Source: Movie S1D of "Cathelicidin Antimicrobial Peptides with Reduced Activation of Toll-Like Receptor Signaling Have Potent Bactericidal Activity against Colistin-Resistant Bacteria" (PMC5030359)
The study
The authors test cathelicidins, short peptides that mammals make against microbes, and modified versions of them, for their effects on bacteria, on human cells and on inflammatory signalling. SMAP-29D is a variant of a sheep cathelicidin with one tyrosine replaced by leucine.

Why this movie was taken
It is part of a time-lapse series on how the peptide acts on single bacteria. The bacterium is Vibrio vulnificus, normally a curved rod, exposed to SMAP-29D in a flow cell. Green is SMAP-29D covalently labelled with fluorescein; blue is DNA stained with DAPI, which the methods say was added before the peptide. The grey background appears to be phase contrast; the methods give a 100x phase-contrast objective and flow-cell imaging at 30 °C. Single panel, a very small crop (64 by 66 pixels). The peptide dose for this movie, frame interval, total duration and scale are not stated, and no clock is visible in the frames seen.

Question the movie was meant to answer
What happens over time to the bacterium's appearance, and where are the peptide and DNA signals, during exposure to the peptide?

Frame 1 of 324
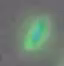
The bacterium is a single Gram-negative Vibrio vulnificus cell. Its envelope is an outer membrane faced with negatively charged lipopolysaccharide, a thin peptidoglycan wall that holds the rod shape against turgor, and an inner membrane that maintains the ion gradients powering the cell. Inside, the chromosomes are compacted into a nucleoid without a nuclear membrane. In other work, cathelicidins such as SMAP-29, which are cationic and form amphipathic helices, are drawn to lipopolysaccharide and perturb or perforate the membranes, and a shorter SMAP peptide crosses them and binds nucleic acids [PMC9871035]. The experiment asks whether SMAP-29D stays at the surface or gets inside, and what then happens to cell shape and DNA.

The peptide has already bound by this frame, so the movie does not show an untreated cell. The cell is still an elongated rod covered in labelled SMAP-29D, with more signal at and just beyond one pole than the other. Its flanks look brighter than its core mainly because the phase-dark body darkens the middle; allowing for that, peptide signal peaks along the cell's axis. Peptide inside would do this, but so would blurred signal from envelope above and below, so entry is unproven. DAPI marks a nucleoid about twice as long as wide, lying along the rod's axis at mid-cell. Whether the membranes are still intact cannot be judged yet.

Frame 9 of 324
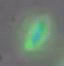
The bacterium shows no response here, because this stretch hardly advances: the picture is essentially held, with some frames exact repeats and the rest differing only in sharpness. The rod outline, the SMAP-29D signal over the body and its bias toward one pole, and the elongated DAPI-marked nucleoid along mid-cell are the same as at the start. The slightly brighter pole and longer nucleoid come with the sharper image and do not show new binding or DNA spreading. This near-still interval therefore says little about how stable the cell is under the peptide.

The polar bias could reflect local lipid composition, since in other bacteria the anionic lipid cardiolipin is enriched at poles [PMC5587548] and could attract cationic peptides; a tilted cell or uneven focus would look similar. A stable outline would not show that the membranes are intact, because a permeabilised cell can keep its shape while its wall holds.

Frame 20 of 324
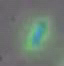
The bacterium still holds its rod shape as the first genuinely new image appears: after a held picture, SMAP-29D fluorescence drops by about a fifth in one step, while the DAPI-marked nucleoid brightens by about a quarter. The nucleoid is still elongated along the cell's axis and still lies within the body. The peptide stays biased toward the same pole and over the cell body, so its overall distribution is kept.

Fluorescein bleaches readily, so the dimming is probably at least partly lost fluorescence; peptide leaving the envelope, or a small focus change, would look alike. The jump follows a held image, so an unknown amount of real time may separate the two. The DNA may look stronger because less peptide signal overlies it, or because DAPI enters more easily through a damaged envelope; DAPI was already present before the peptide, and one step cannot separate these. The DNA remains inside the cell, with no sign of lysis.

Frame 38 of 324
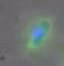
The bacterium's envelope gives way on one flank: at frame 29 its DNA abruptly shifts sideways, the main event so far. Through frame 28 the DAPI-marked nucleoid is an elongated streak along the axis. In the next frame it is a rounder patch displaced by about a fifth of the cell's width toward one flank near mid-cell, and DAPI signal jumps by about a third. The cell and the separate dark speck stay put in that step, so this is neither drift nor a fixed channel misalignment. The bright rim along that flank opens at the same moment, and dark material lies outside the former outline, as expected if nucleoid and cytoplasm push out in a bleb.

In Vibrio cholerae, another cathelicidin drives DNA and cytoplasm into membrane-bound blebs where peptidoglycan is being actively renewed [PMC6737244]; turgor acting on a local wall defect is probably at work here too. The brighter DAPI could mean easier dye entry, or DNA leaving peptide that hid or quenched it. SMAP-29D keeps fading but still covers the rod and extends over the bulging side. The rest of the rod keeps its shape and density.

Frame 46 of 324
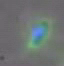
The bacterium's displaced DNA stays out toward the bulging flank instead of springing back. The DAPI patch remains rounded and offset from the rod's axis by about a third of the cell's width, with a small outward gain at most. Its brightness has levelled off, though the patch is now near the top of the display range, so further increases would be hard to see. The sudden displacement has therefore become a stable deformation, as expected once the pressure that drove material out has partly dissipated or a membrane contains it.

SMAP-29D keeps its bias toward the same pole, and its slow fading continues over the whole cell, as bleaching would produce. Its signal still reaches farther out on the bulging side than on the opposite flank, so peptide probably covers or fills the protrusion as well. The remaining rod keeps its length and phase-dark density, so whatever opened the wall is local and has not led to wholesale lysis.

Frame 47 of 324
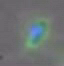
The bacterium shows no clear biological response in this single-frame step. The cell, its displaced DNA and its peptide-rich pole all shift together, and a dark speck elsewhere in the field moves the same way, so this is drift of the view rather than swimming or DNA moving within the cell. The DAPI patch keeps about the same size and brightness and its offset toward the bulging flank, so the protrusion is holding.

SMAP-29D keeps the same overall pattern; small changes in the rim around the opposite pole are no larger than the frame-to-frame flicker. The body on either side of the DNA still looks phase-dark, suggesting the cell retains much of its dense content despite the breach in its wall; smaller leaks of ions or metabolites would not show.

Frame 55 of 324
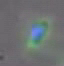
The bacterium's bulge becomes visible in phase contrast: a dark outline now shows beyond the DNA, on the side toward the peptide-poorer pole, where the opposite flank has none. It fits the edge of a bleb holding dense material around the displaced nucleoid. The DAPI patch stays rounded and creeps outward a little, to nearly half a cell width from the rod's axis, without brightening further. DNA is therefore still leaving the rod's core slowly after its abrupt displacement, or the bleb that carries it is still filling.

SMAP-29D keeps fading over the whole cell, which bleaching explains most simply, and part of the outline emerges because less peptide haze now hides it. A local wall defect with the membrane ballooning through it would produce such a bulge while the rest of the rod stays intact; the movie does not label wall or membrane, so which layer encloses the DNA is not shown. The rod keeps its length and density, with no wholesale lysis.

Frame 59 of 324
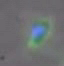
The bacterium shows no new large response over this short interval. Its DNA stays displaced toward the bulging flank by nearly half a cell width, as a rounded DAPI patch of about the same brightness, and the dark outline of the bulge persists beside it. In the last step the DNA, the cell and the separate dark speck all shift the same way, so the view drifted and the nucleoid did not move within the cell in that step.

SMAP-29D continues its slow overall fading and remains strongest over the body toward the favoured pole. Peptide that crossed the inner membrane could give signal there, but so could peptide on the envelope above and below, so entry remains unproven. The rest of the cell stays elongated and dense, so the breach has not visibly led to general lysis.

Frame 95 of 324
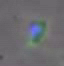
The bacterium's DNA moves farther out of the rod: the DAPI patch goes from nearly half to about 0.6 of a cell width from the axis, so its centre now lies just outside the body's edge. It remains compact and round, capped by a dark arc on the side toward the opposite pole that has become clear in phase contrast. Together they look like a bleb holding the nucleoid beside the rod. The slow outward movement suggests continued filling or relaxation of that bleb after the initial rupture.

The DAPI patch keeps its peak brightness, which is near the display limit, but its bright area and total signal fall by about a fifth. Bleaching, loss of haze or tighter DNA packing could each do this. SMAP-29D fades by nearly half over the whole cell, fitting bleaching; it remains stronger toward the favoured pole. The half of the rod beside the bleb had looked paler and now looks darker again, probably because overlapping label fades. The body therefore keeps much of its dense content.

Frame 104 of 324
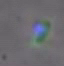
The bacterium keeps its extruded DNA beside the rod, with no abrupt new response. The cell and the separate dark speck move the same way, so the view is still drifting; relative to the rod, the DAPI patch stays just outside the body's edge and changes little over this short interval. Its apparent rounding in the last step comes with a compression refresh and does not establish further nucleoid condensation. The dark arc around the DNA persists, so the bleb still has an edge and has not visibly burst.

SMAP-29D is still clearest over the phase-dark body toward the favoured pole, and its overall fading is slow. Peptide in the cytoplasm would look like this, but peptide on the envelope above and below would too. The rod itself remains dense, so the envelope holds in most large molecules away from the breach.

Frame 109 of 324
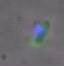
The bacterium shows no clear new response over these few frames. Its rod stays elongated and phase-dark, and its DNA remains a compact DAPI patch in the bulge beside it. The patch keeps about the same brightness, and its alternation between a rounder and a squarer outline is compression, not repeated condensation and relaxation. A faint DAPI-like spot beyond the opposite pole becomes a little clearer, but it is detached from the nucleoid and sits within a compression block, so it does not show DNA escaping from the bleb.

SMAP-29D changes only within its flicker at the two poles and keeps its bias toward the favoured one. The dark arc around the DNA is still present, which suggests the extruded material remains enclosed and has not dispersed into the flowing medium.

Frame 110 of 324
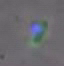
The bacterium shows no clear response in this single-frame step. Its cell body, displaced DNA and peptide-rich pole shift the same way as the separate dark speck, by about the same amount, so the view jumped and the nucleoid did not move relative to the rod. The DAPI-like spot beyond the opposite pole disappears at once, which confirms that it was not escaped DNA. The nucleoid in the bulge keeps about the same brightness, and the straight edge on its outer side is a compression boundary.

SMAP-29D still covers the body and favours the same pole, and small changes in its evenness are flicker, so they add nothing to the case for entry. The rod remains phase-dark, so the envelope away from the bulge probably still holds in most large molecules, even if it leaks small ones.

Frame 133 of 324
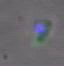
The bacterium holds its extruded DNA in place while its labels fade. The DAPI patch ends about 0.7 of a cell width from the rod's axis, barely farther than before, and the dark arc beside it persists, so the bleb has nearly stopped growing and has not visibly burst. The patch keeps its peak brightness, near the display limit, but its bright area and total DAPI signal shrink. Bleaching probably contributes, with tighter packing of the DNA possible.

SMAP-29D falls by about a third, most completely along the flanks and at the peptide-poor pole, leaving what is visible over the body and around the favoured pole. Bleaching remains the simplest explanation, and some detachment is possible. The bare-looking edge of the opposite pole follows a compression boundary where colour lags behind the drifting cell, so its sharpness is not reliable. No peptide is seen to build up over the DNA. The rod stays dense, so the damage remains local.

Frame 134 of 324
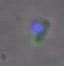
The bacterium shows no clear response to SMAP-29D in this single-frame step. Its cell body, bulging DNA and peptide-rich pole shift together with the separate speck, by about the same amount, so the view jumped and the cell neither swam nor moved its DNA.

Peptide signal again reaches the outer edge of the opposite pole, though faintly, which supports the earlier reading that its bare appearance was colour lagging behind the drifting cell. SMAP-29D also persists at the favoured pole with its pale halo. The DAPI-marked nucleoid beside the rod keeps about the same brightness; it looks slightly narrower, but its straight outer side is a compression boundary, so this is not evidence of condensation. The phase-dark body is still continuous from pole to pole, so away from the bulge the envelope probably still retains most large molecules.

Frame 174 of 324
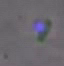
The bacterium's DNA settles as a compact patch beside the rod, about three quarters of a cell width from its axis, so the slow outward movement is all but over. With less peptide haze, the phase-dark body and the separate DAPI patch are plain to see, joined along mid-cell, with a fainter dark arc around the DNA's far side toward the opposite pole. A stable bleb fits this: material pushed through a local gap in the wall, held by membrane or by its own compaction. The cell looks slimmer near the favoured pole, but this mostly follows the lost halo, so it is not good evidence of shrinkage.

SMAP-29D falls by more than half but stays stronger in the body toward the favoured pole, so the polar bias survives. Bleaching probably still dominates, with some detachment possible. DAPI declines a little. The body remains phase-dark, unlike Vibrio cholerae cells in other work, which lost nearly all phase contrast as their contents left [PMC6737244], so here extrusion was probably partial.

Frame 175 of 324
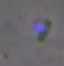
The bacterium shows no clear response in this single-frame step: its phase-dark body still runs from pole to pole, arguing against sudden lysis, though smaller leaks would not show. Its DAPI-marked DNA stays in the bulge beside the rod at about the same brightness and moves no farther out. The squarer outline follows compression boundaries and does not show condensation.

The dark arc beyond the DNA persists, so the extruded material still has an edge on that side; its slight change in continuity is within the flicker. SMAP-29D looks weaker over the body beside the favoured pole, but one colour refresh cannot show peptide moving outward, and entry remains unproven.

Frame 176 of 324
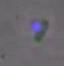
The bacterium shows no clear response to SMAP-29D in this single-frame step. Its phase-dark body, extruded DNA and peptide-rich pole shift together with the separate speck, by about the same amount, so the view jumped and the DNA did not move relative to the cell. DAPI stays about as bright beside the body; its narrower look comes from a straight compression boundary on its outer side, not from condensation.

SMAP-29D looks slightly fuller again over the body beside the favoured pole, so the weakening there in the previous step was flicker. The dark arc beyond the DNA is still present, a little fainter toward the opposite pole, with no sign that the bleb has burst or been carried off by the flow. The remaining body stays dense, without visible lysis.

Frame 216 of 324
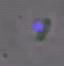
The bacterium keeps its extruded DNA beside the rod in a steady position, about 0.8 of a cell width from the axis, while both labels go on fading. The DAPI patch stays compact with a bright centre, but its total signal declines by about a tenth, so DNA staining is slowly losing visibility too, probably by bleaching. The dark arc beyond the patch is thinner. Material in the bleb may be becoming less dense, although fading label around it makes this weak evidence.

SMAP-29D drops by nearly half. What is left lies mainly over the body toward the favoured pole, where it is still about twice as strong as toward the other pole, so the bias persists as bleaching of an uneven label would predict. The thin halo outside that pole has almost gone. The rod stays phase-dark from pole to pole with no loss of length, so the breach has sealed or stays plugged, and no wholesale lysis is visible.

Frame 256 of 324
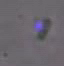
The bacterium holds the same two-part form, a dense rod with extruded DNA beside it, while its last SMAP-29D signal disappears from the end that had less. Peptide fluorescence toward the opposite pole is near background by mid-interval, leaving a plain phase-dark end, while the favoured pole's side of the body keeps a dull signal. Bleaching toward background would unmask whichever end holds more peptide; local detachment is also possible.

The DAPI-marked DNA keeps a bright centre but its bright area and total signal fall by nearly a third, and it moves out hardly at all. Bleaching could do this, or the DNA could be losing its outer, less dense part; the movie cannot separate them. The dark arc beyond the patch is now less distinct, so the bleb's edge is harder to follow. The rod's persistent density and length still argue against wholesale lysis, and nothing shows DNA streaming away.

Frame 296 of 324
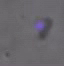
The bacterium has lost its last clear SMAP-29D signal, and its DNA label now dims visibly at its centre as well as in total. Peptide fluorescence at the favoured pole goes with the first frame of the interval and does not return, leaving both poles plain phase-dark. DAPI becomes paler in that same step, then keeps falling, and by the end of the interval its peak is down by more than a third and its total by nearly half. The first step coincides with a colour-compression refresh, but the continued decline does not, so bleaching or gradual loss of stained DNA is also needed. Bleached or sparse peptide could remain on the envelope or inside, so lost fluorescence does not mean lost peptide.

The DNA stays a compact patch beside the body, about 0.8 of a cell width from the axis, and does not spread, which favours bleaching over dispersal. Its late shift is shared by the cell and the separate speck. The rod still looks dense from pole to pole, though this cannot show that the cell is alive.

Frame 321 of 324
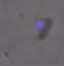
The bacterium reaches the end of the movie without a visible new response to SMAP-29D. Its rod stays phase-dark and about the same length from pole to pole, so it has probably kept most of its dense contents even though its visible DNA lies outside the body's edge. A cell whose nucleoid has been pushed out can hardly grow or divide again, but killing itself is not reported by any label here, and depolarisation or small leaks would not show.

The DAPI-marked DNA remains a compact patch beside the rod. It dims slightly more and then levels off, and it neither spreads nor moves farther out, so the extruded DNA is in a stable state, probably enclosed by membrane or held by its own compaction. No clear SMAP-29D signal returns. A faint tint beside one pole appears and fades outside the cell body, so it is probably colour compression and not peptide rebinding. Whether peptide entered the cytoplasm remains unresolved.

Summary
Vibrio vulnificus relies on a charged outer membrane, a shape-holding wall and an inner membrane around its DNA. Cationic SMAP-29D is expected to bind the envelope and breach it. No clock is shown, so times are frame numbers of 324; frames 1–19 are almost a held image.

At frame 1 SMAP-29D already covered the rod, with more at one pole, and DAPI marked an elongated nucleoid along the axis. Between frames 28 and 29 the DNA abruptly rounded up and shifted toward one flank, as the peptide-bright rim there opened; cell and field did not move. From about 47 a dark arc outlined a bulge around the DNA. The DNA crept outward, from about a fifth of a cell width at first to three quarters by about 150–174, then stayed as a compact patch beside the rod. SMAP-29D faded steadily, halving about every 35 frames until about 174, and was lost by 257. Total DAPI also declined from about 50. The rod stayed dense and kept its length.

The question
The movie answers it partly. The rod persists throughout, but its outline changes: one flank bulges at frame 29 and the nucleoid leaves the body through it, ending outside the body's edge (95, 175, 321). DNA extrusion into a bleb explains this best. In a companion movie at 2 µM SMAP-29D, another cell pushes out a phase-dark side lobe in a single frame and keeps it, and in Vibrio cholerae a related cathelicidin drives DAPI-stained DNA and cytoplasm into membrane-bound blebs [PMC6737244].

SMAP-29D lies over the whole cell, highest along the axis once the phase-dark body is allowed for, and extends over the bulge (29–59); it stays biased toward one pole until it fades. Peptide entry, the layer enclosing the DNA, and death are not shown. Envelope peptide above and below could mimic entry, and bleaching could mimic peptide loss. Untreated cells in a companion movie grow and divide, but without matched fluorescence. Coarse colour compression limits localisation.

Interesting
1. The DNA leaves abruptly at mid-cell while the rod stays dense. Turgor may have driven it through a local wall defect where peptidoglycan is being renewed, and the bleb or the DNA itself may then plug the gap. Confidence is high for the sudden displacement, moderate for a bleb, low for the site's cause. Membrane dye, pulse-labelled wall and a cytoplasmic fluorescent protein would test it.

2. DAPI signal jumps by about a third in the same frame. More dye could enter, or DNA leaving peptide-rich cytoplasm could escape masking or quenching. Confidence is moderate for the jump, low on cause. An impermeant DNA dye with a fluorescent nucleoid protein, and unlabelled peptide, would separate these.

3. SMAP-29D favours one pole. Polar anionic lipid might attract it, or perhaps the lipopolysaccharide-bearing sheath of the Vibrio polar flagellum [PMC3941163]. Confidence is moderate for the bias, low for the cause. Flagellum labelling, flagellum-less and cardiolipin-deficient mutants, and a photostable peptide label would test it.

